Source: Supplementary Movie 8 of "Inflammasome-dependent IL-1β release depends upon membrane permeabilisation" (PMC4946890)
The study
The authors prime mouse macrophages with bacterial LPS, then add a second stimulus such as extracellular ATP, which acts on the P2X7 receptor and activates the NLRP3 inflammasome. They study the plasma membrane and IL-1β release, with and without the plant polyphenol punicalagin.

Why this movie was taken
It belongs to a pair following the plasma membrane of live mouse bone marrow-derived macrophages during ATP treatment (5 mM, after LPS at 1 µg/ml for 4 h), one with punicalagin and one without. Only "ATP" is printed here, so this is most likely the one without punicalagin; the movie's own legend was not available. Cells are stained with cholera toxin B-Alexa Fluor 647, which labels cholesterol-rich membrane rafts. Single panel, fluorescence shown in inverted grey (darker means more label). The printed clock appears to be min:s, 00:00 to 36:30, about 30 s per frame; the red "ATP" label is absent in the first frame, which is before ATP. Scale bar 10 µm.

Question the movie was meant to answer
Do the cell outline and the labelled membrane change after ATP is added, and if so how and when?

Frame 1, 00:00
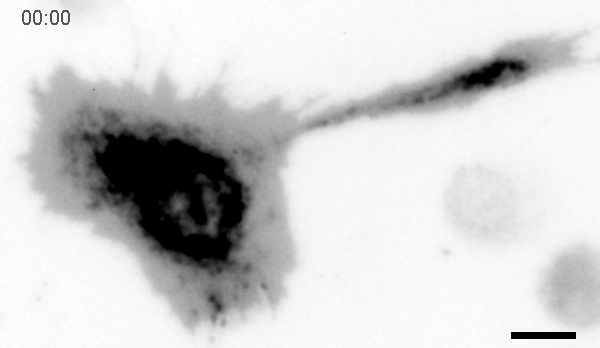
A bone marrow-derived macrophage primed with LPS sits flat and well attached, its membrane intact as far as this label can show, before any ATP arrives. The cell spreads to about 40 µm across. Its thin lamella reaches roughly 3 to 10 µm beyond the dense cell body and ends in a ragged margin of short spikes and fine fibres, which implies a working actin cortex and adhesions. Cholera toxin B binds the ganglioside GM1, enriched in cholesterol-rich rafts. It labels the lamella evenly, while the cell centre is dense to saturation, probably from thicker, folded membrane plus toxin already endocytosed toward recycling and Golgi compartments; the paler patches within may be where the nucleus excludes label. A spindle-shaped process with its own dense body, probably a second macrophage, touches the spread cell's edge. Two rounded, faint cells nearby may be loosely attached or out of focus.

From other work, LPS induces pro-IL-1β and NLRP3. ATP then opens P2X7, potassium leaves the cell, and NLRP3 activates caspase-1, which matures IL-1β and cleaves gasdermin D, whose pores can permeabilise the membrane. IL-1β lacks a secretion signal, so its exit depends on what happens at the plasma membrane. The experiment tests whether this outline and raft label hold, retract, bleb or redistribute after ATP.

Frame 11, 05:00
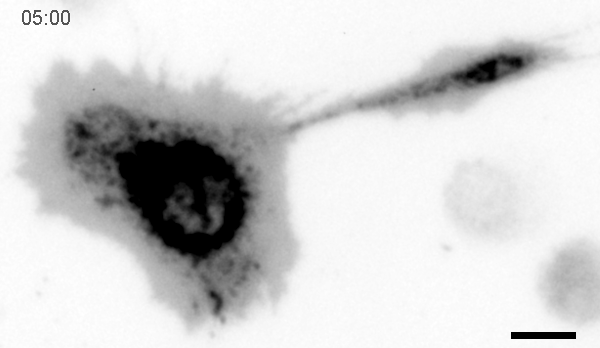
Both macrophages are still remodelling normally, and because no ATP label is printed up to 05:00, this is probably still baseline. The large cell stays fully spread with no blebs or collapse, and its footprint grows by about 5%. Its lamella advances mainly along the spiked margin, filling in between spikes, and a little on the side away from its neighbour, while its corner beside the neighbour draws back and leaves fine fibres. This is probably ordinary actin-driven protrusion balanced by adhesion release.

The spindle-shaped cell pulls in its far tip, leaving thin retraction fibres, and from about 02:30 spreads a new lamella sideways around its body, as a living macrophage changing polarity would.

Inside the large cell, the outer arm of the dense cholera toxin B mass resolves into a mesh of spots and short strands. Most of that appears in one step at 01:30, when both cells sharpen together, so better focus reveals compartments that were already there rather than new ones forming. Over the following minutes the spots change places and the dense arm shortens gradually toward the presumed nucleus. This is probably labelled endosomes and tubules moving along microtubules, although the label also dims slowly, which makes a saturated mass look smaller. Raft label remains continuous across the lamella.

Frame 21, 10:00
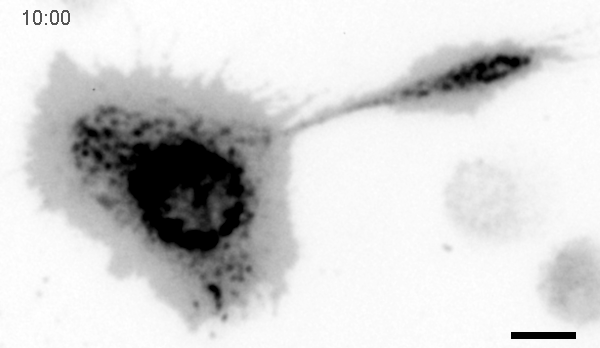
The large macrophage is still in ordinary migratory remodelling, with no ATP label yet printed, so this extends the baseline. The margin that was a smooth, inward-curving arc, probably held under actomyosin tension between adhesions, starts protruding from about 06:00; by 10:00 the lamella fills much of that bay with blunt lobes. These are flat and as evenly labelled as the rest of the lamella, so they look like actin-driven ruffles or lamellipodia rather than blebs. The adjacent outer edge meanwhile draws back slightly, so protrusion and retraction roughly offset each other.

The cholera toxin B-positive compartments around the nucleus now resolve as separate puncta, probably endosomes. That sharpening comes mainly between 09:30 and 10:00, in both cells at once, which suggests a focus shift rather than a burst of endocytosis. The spindle-shaped cell keeps its side lamella and its contact with the neighbour. Both membranes remain continuous, giving a dynamic but stable reference for ATP.

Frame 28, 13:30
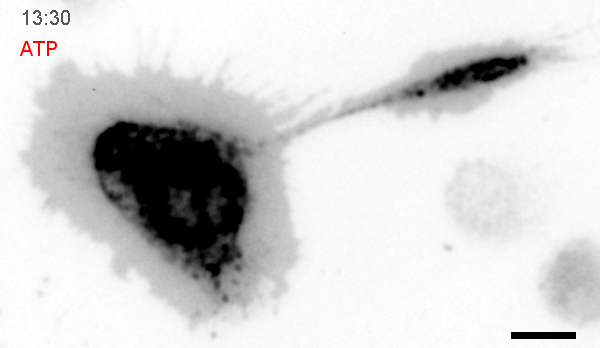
Within about two minutes of ATP, the large macrophage pulls its cell body inward while its lamella stays attached. The ATP label first appears at 11:30, confirming the earlier notes as baseline. The cholera toxin B-positive compartments stay dispersed until then. A faint curved border shows around the cell body by 12:00, and from 13:00 to 13:30 the compartments crowd fast toward the nucleus from both ends of the cell, packing into a dense mass with a smooth, taut boundary.

P2X7 opening lets in calcium and, in other work on macrophages, engages Rho-family G proteins as the cytoskeleton rearranges (PMC8745241), so actomyosin contraction probably makes the body rounder and thicker; endosome transport along microtubules could add to it. Focus alone would not explain this inward movement. The spindle-shaped cell's dense region compacts slightly.

The lamella keeps its footprint, even extending small lobes, with continuous raft label and no blebs. Its label nevertheless dims by more than a tenth from 12:30, while the rounded cells nearby lose only about 3%. Lamellar membrane may be drawn into the body, or the lamella may simply receive less out-of-focus haze as the body withdraws. I would guess this is early P2X7 signalling, ahead of any gasdermin D-driven lysis.

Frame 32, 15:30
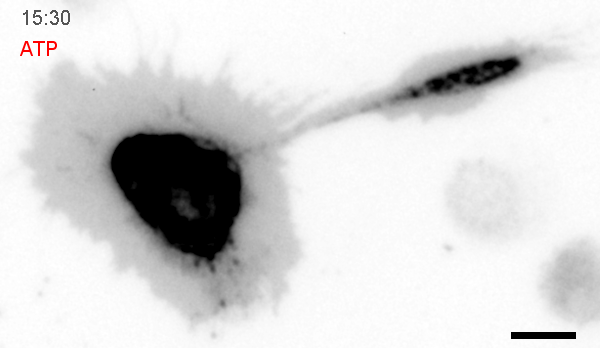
The large macrophage keeps contracting its cell body toward the nucleus while its lamella stays anchored, so four minutes into ATP the cell is separating into a compact centre and a thin, flat skirt. The dense body has lost about a quarter of its area since 12:00. Its border draws in fastest up to about 14:30, mainly from the end away from the neighbour, then slows. The gaps between cholera toxin B-positive compartments close as it does, and the paler, presumably nuclear patches shrink. That fits the earlier idea of a body becoming rounder and thicker under actomyosin tension, with more labelled membrane stacked in depth, though saturation hides whether raft label itself increases.

From 14:00, small spots and then short strands appear in the lamella just outside the body; they may be membrane tubules or folds left as the body withdraws. A few puncta also remain outside its tapered end.

The lamella's footprint persists without blebs or rupture, so adhesions probably still hold. Its label stays even but is now about a fifth weaker than just before ATP, more so at the tapered end, against about 5% in the rounded cells nearby; membrane may have moved into the body, though less haze from the withdrawn body could also lower it. The spindle-shaped cell mildly tightens its dense region too, drawing it away from its far tip.

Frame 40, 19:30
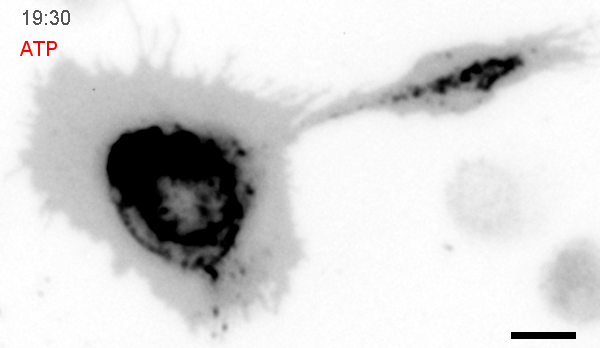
The large macrophage's cell body has stopped contracting and begins to expand, so the inward pull was a transient early response. From about 16:00 the paler, presumably nuclear zone widens again and its two patches merge. After 18:00 the change quickens: the body's straight flank bows outward, and a paler rim opens between the dense cholera toxin B-positive mass and a thin labelled border. Separate puncta emerge on the side facing the neighbour.

Relaxing actomyosin tension could let the body flatten and its compartments spread. Alternatively, ion and water entry through P2X7 or early gasdermin D pores could be swelling it; raft label cannot separate these. The spindle-shaped cell's dense region also loosens into spots as its lamella broadens, so a shared response or focus drift may contribute to the sharper puncta.

The short strands near the body fade by about 17:30, consistent with temporary folds or tubules. The lamella keeps its footprint and continuous label, with no clear blebs or rupture roughly eight minutes into ATP.

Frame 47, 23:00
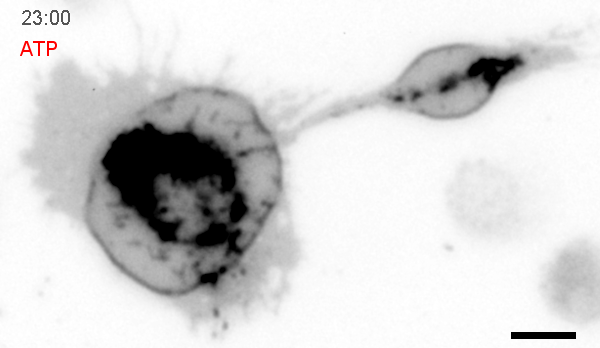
The large macrophage is now ballooning, which favours the earlier swelling explanation over simple relaxation and flattening. From 20:00 a bulge free of dense compartments lifts off the side toward its neighbour. A second opens at the tapered end between 20:30 and 21:00, its border leaping about 3 µm in 30 s, and by 22:00 further leaps join the two into one smooth, taut dome; expansion then slows. Sudden local leaps suggest membrane tearing free of a weakened cortex patch by patch, as blebs do, with fluid filling the space behind it. The dense cholera toxin B-positive mass stays near the nucleus. The dome carries about twice the lamella's label, so its membrane is not visibly depleted of raft marker, though haze from the dense mass may add to it; its dark rim is probably membrane seen edge-on. Thin labelled strands crossing the gap may be stretched tubules or membrane tethers.

The spindle-shaped macrophage rounds into a smooth lens over the same minutes, its compartments pushed toward one end, so this is a shared response rather than focus drift.

Ion and water entry through P2X7 or gasdermin D pores could drive it; neither is imaged. In J774 macrophages, 3 mM ATP caused swelling that needed P2X7 but not NLRP3 (PMC6877589), so swelling alone does not report the inflammasome. The outline stays continuous, so no gross rupture is visible. By 23:00 the lamella thins and recedes in places, but most of it kept its label through the burst, so it was probably not the dome's main membrane source.

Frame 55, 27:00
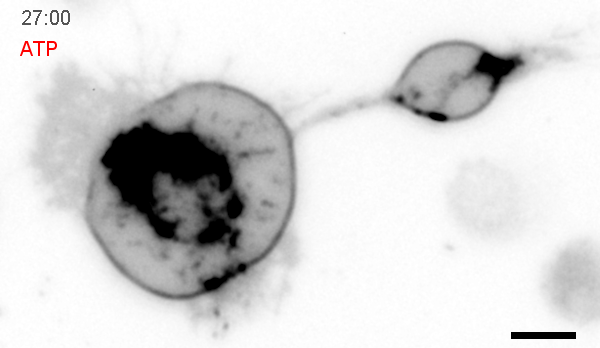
The large macrophage is still swelling, more slowly and mainly toward its neighbour, where a flattened flank fills out into a smooth curve and the border advances 2 to 3 µm, most of it by 25:00. Membrane pushed out by internal pressure, without a functioning cortex to shape it, would look like this. The outline stays continuous, though small pores would not be visible.

The cholera toxin B-positive compartments hardly move, although they changed places from minute to minute before ATP, suggesting that organelle transport has largely stopped. In macrophages undergoing pyroptosis, gasdermin D permeabilisation coincides with loss of cell movement, loss of mitochondrial activity and swelling, before lysis (PMC5682879). The long strand also keeps its place and length while the border moves past it, which weakens my earlier idea of a stretched tether; it is more probably a tubule or a fold in the substrate-side membrane.

The lamella loses a fifth to a quarter of its label in these four minutes, turns mottled and shrinks, while the rounded cells nearby dim only slightly. It is probably losing adhesion and membrane. Some may drain into the dome, but the loss comes after the fastest ballooning. The spindle-shaped macrophage rounds further, and its central row of compartments shifts abruptly between 24:30 and 25:00, with a dense patch appearing against the border, as if a cytoskeletal support gave way. The process linking the cells thins.

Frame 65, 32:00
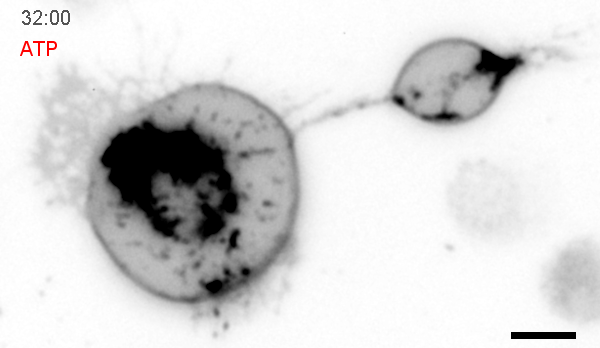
The large macrophage has almost stopped swelling, about 20 minutes into ATP, so water entry and membrane resistance are probably near balance. Only the side by the former flank still creeps outward, by 1 to 2 µm in five minutes. There the border passes a row of cholera toxin B-positive compartments that had been pressed against it, leaving them inside as separate spots. They barely move, so they are probably held near the substrate while the membrane peels away and bulges over them. The border also blurs there, as an overhanging dome would if its widest part rose above the focal plane; a slight focus shift could add to this.

The abandoned lamella breaks up steadily into a mesh of holes and strands: holes are plain by 29:00 and keep deepening to 32:00. Probably its unsupported membrane opens or retracts between remaining adhesions. The process linking the cells thins, so that two labelled swellings already present along it stand out like beads; loss of the cytoskeleton inside the process could do this.

The spindle-shaped macrophage rounds slightly more. Both cell bodies keep a continuous border and their raft label, so I see no gross rupture; small pores remain possible.

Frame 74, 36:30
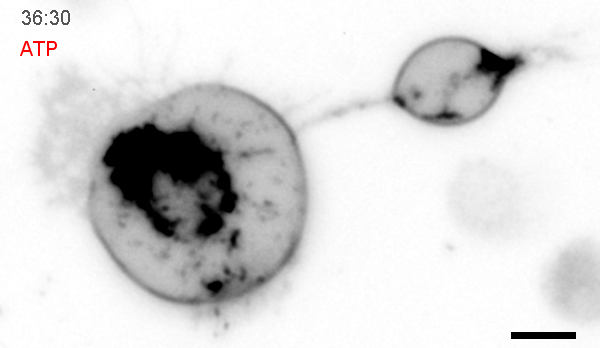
About 25 minutes into ATP, the large macrophage is a ballooned cell close to steady state, but it still yields in small steps on the side facing its neighbour and its former flank. The border there holds from 32:00 to 34:00, then advances 1 to 2 µm, and the last flattened stretch rounds into a smooth curve, as a membrane under internal pressure with little cortical support would. Compartments beneath change with the steps. One near the border gains a ring of faint spots between 34:00 and 34:30, and between 35:00 and 35:30, as the flank moves out, a round one becomes a short curved strand. I suspect attachments between membrane, compartments and substrate are giving way one after another. The dense cholera toxin B-positive mass and the strand beside it hold their places, so organelle transport still looks arrested.

The old lamella, its fibres and the linking process fade further, but only a little more than the rounded cells nearby, and the fibres blur; bleaching and a slight focus shift away from the substrate probably explain much of this. The spindle-shaped macrophage barely changes.

Neither cell deflates or visibly ruptures. ATP is thus followed by contraction, then lasting swelling with lamella loss, which is compatible with IL-1β leaving through small pores, though neither pores nor cytokine are imaged.

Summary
A primed macrophage keeps its flat shape through actin, adhesions and a membrane anchored to its cortex, and 5 mM ATP is followed by the loss of this in stages. Before the ATP label appears at 11:30, both macrophages remodel normally: lamellae protrude and retract, and cholera toxin B-positive compartments shift around the presumed nucleus. From about 12:00 to 15:30 the large cell pulls its body inward, losing about a quarter of the body's area while its lamella stays attached, probably by actomyosin contraction downstream of P2X7. From 16:00 the body relaxes and expands. Between 20:00 and 22:00 bulges leap out and join into a smooth dome, and the spindle-shaped neighbour rounds over the same minutes. Ion and water entry through P2X7 or gasdermin D pores probably drives this against a weakened cortex. From 23:00 swelling slows, compartments hardly move, and the old lamella pales and breaks into a mesh. By 36:30 both cells remain ballooned with continuous, labelled borders.

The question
Yes, both change. The outline of the cell body contracts within about two minutes of ATP (12:00 to 15:30), then balloons from 20:00, about eight to nine minutes in; compare 10:00, 19:30 and 27:00. Raft label in the lamella falls by about a fifth during contraction, partly recovers by 20:00, then falls to about half its pre-ATP level by 36:30, more than the roughly 15% lost by rounded cells nearby. The dome keeps its label throughout, with a dark rim where membrane is probably seen edge-on. The movie answers clearly for shape and timing, but only partly for the membrane: saturation hides changes in total label, haze and focus vary, and small pores would be invisible. In the companion movie, a macrophage given punicalagin before ATP stays spread and raises no dome over the same 25 minutes. That fits protection by punicalagin, but so few cells cannot establish it, nor IL-1β release.

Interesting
First, contraction precedes swelling, with the lamella still attached. This could mean that early P2X7 signalling through Rho/ROCK is separable from later water entry, which P2X7 can drive without NLRP3 in other macrophages (PMC6877589). I am confident of the order, not the cause. ROCK inhibition, and gasdermin D- or P2X7-deficient macrophages with a dye-entry reporter, would test it.

Second, the lamella loses most of its label after the dome's fastest growth, from about 23:00 to 32:00. The outer lamella therefore probably did not supply the first burst of dome surface; folds, exocytosis or the membrane directly beneath could have. I am fairly sure of the timing, not the source. Photobleaching the lamella or dome and following label exchange, with volumetric imaging, would test this.

Third, cholera toxin B-positive compartments nearly stop moving after ballooning, and some stay in place as the border passes them. I am fairly sure of the arrest: compartments keep shuffling in a companion cell with no treatment printed. Yet in the punicalagin companion they also become still before ATP and without a dome, so arrest does not by itself mark ballooning. Here it could reflect pyroptotic loss of mitochondrial activity (PMC5682879), microtubule failure, or attachment near the substrate. Tubulin and Rab imaging, with an intracellular ATP sensor, would help distinguish these.

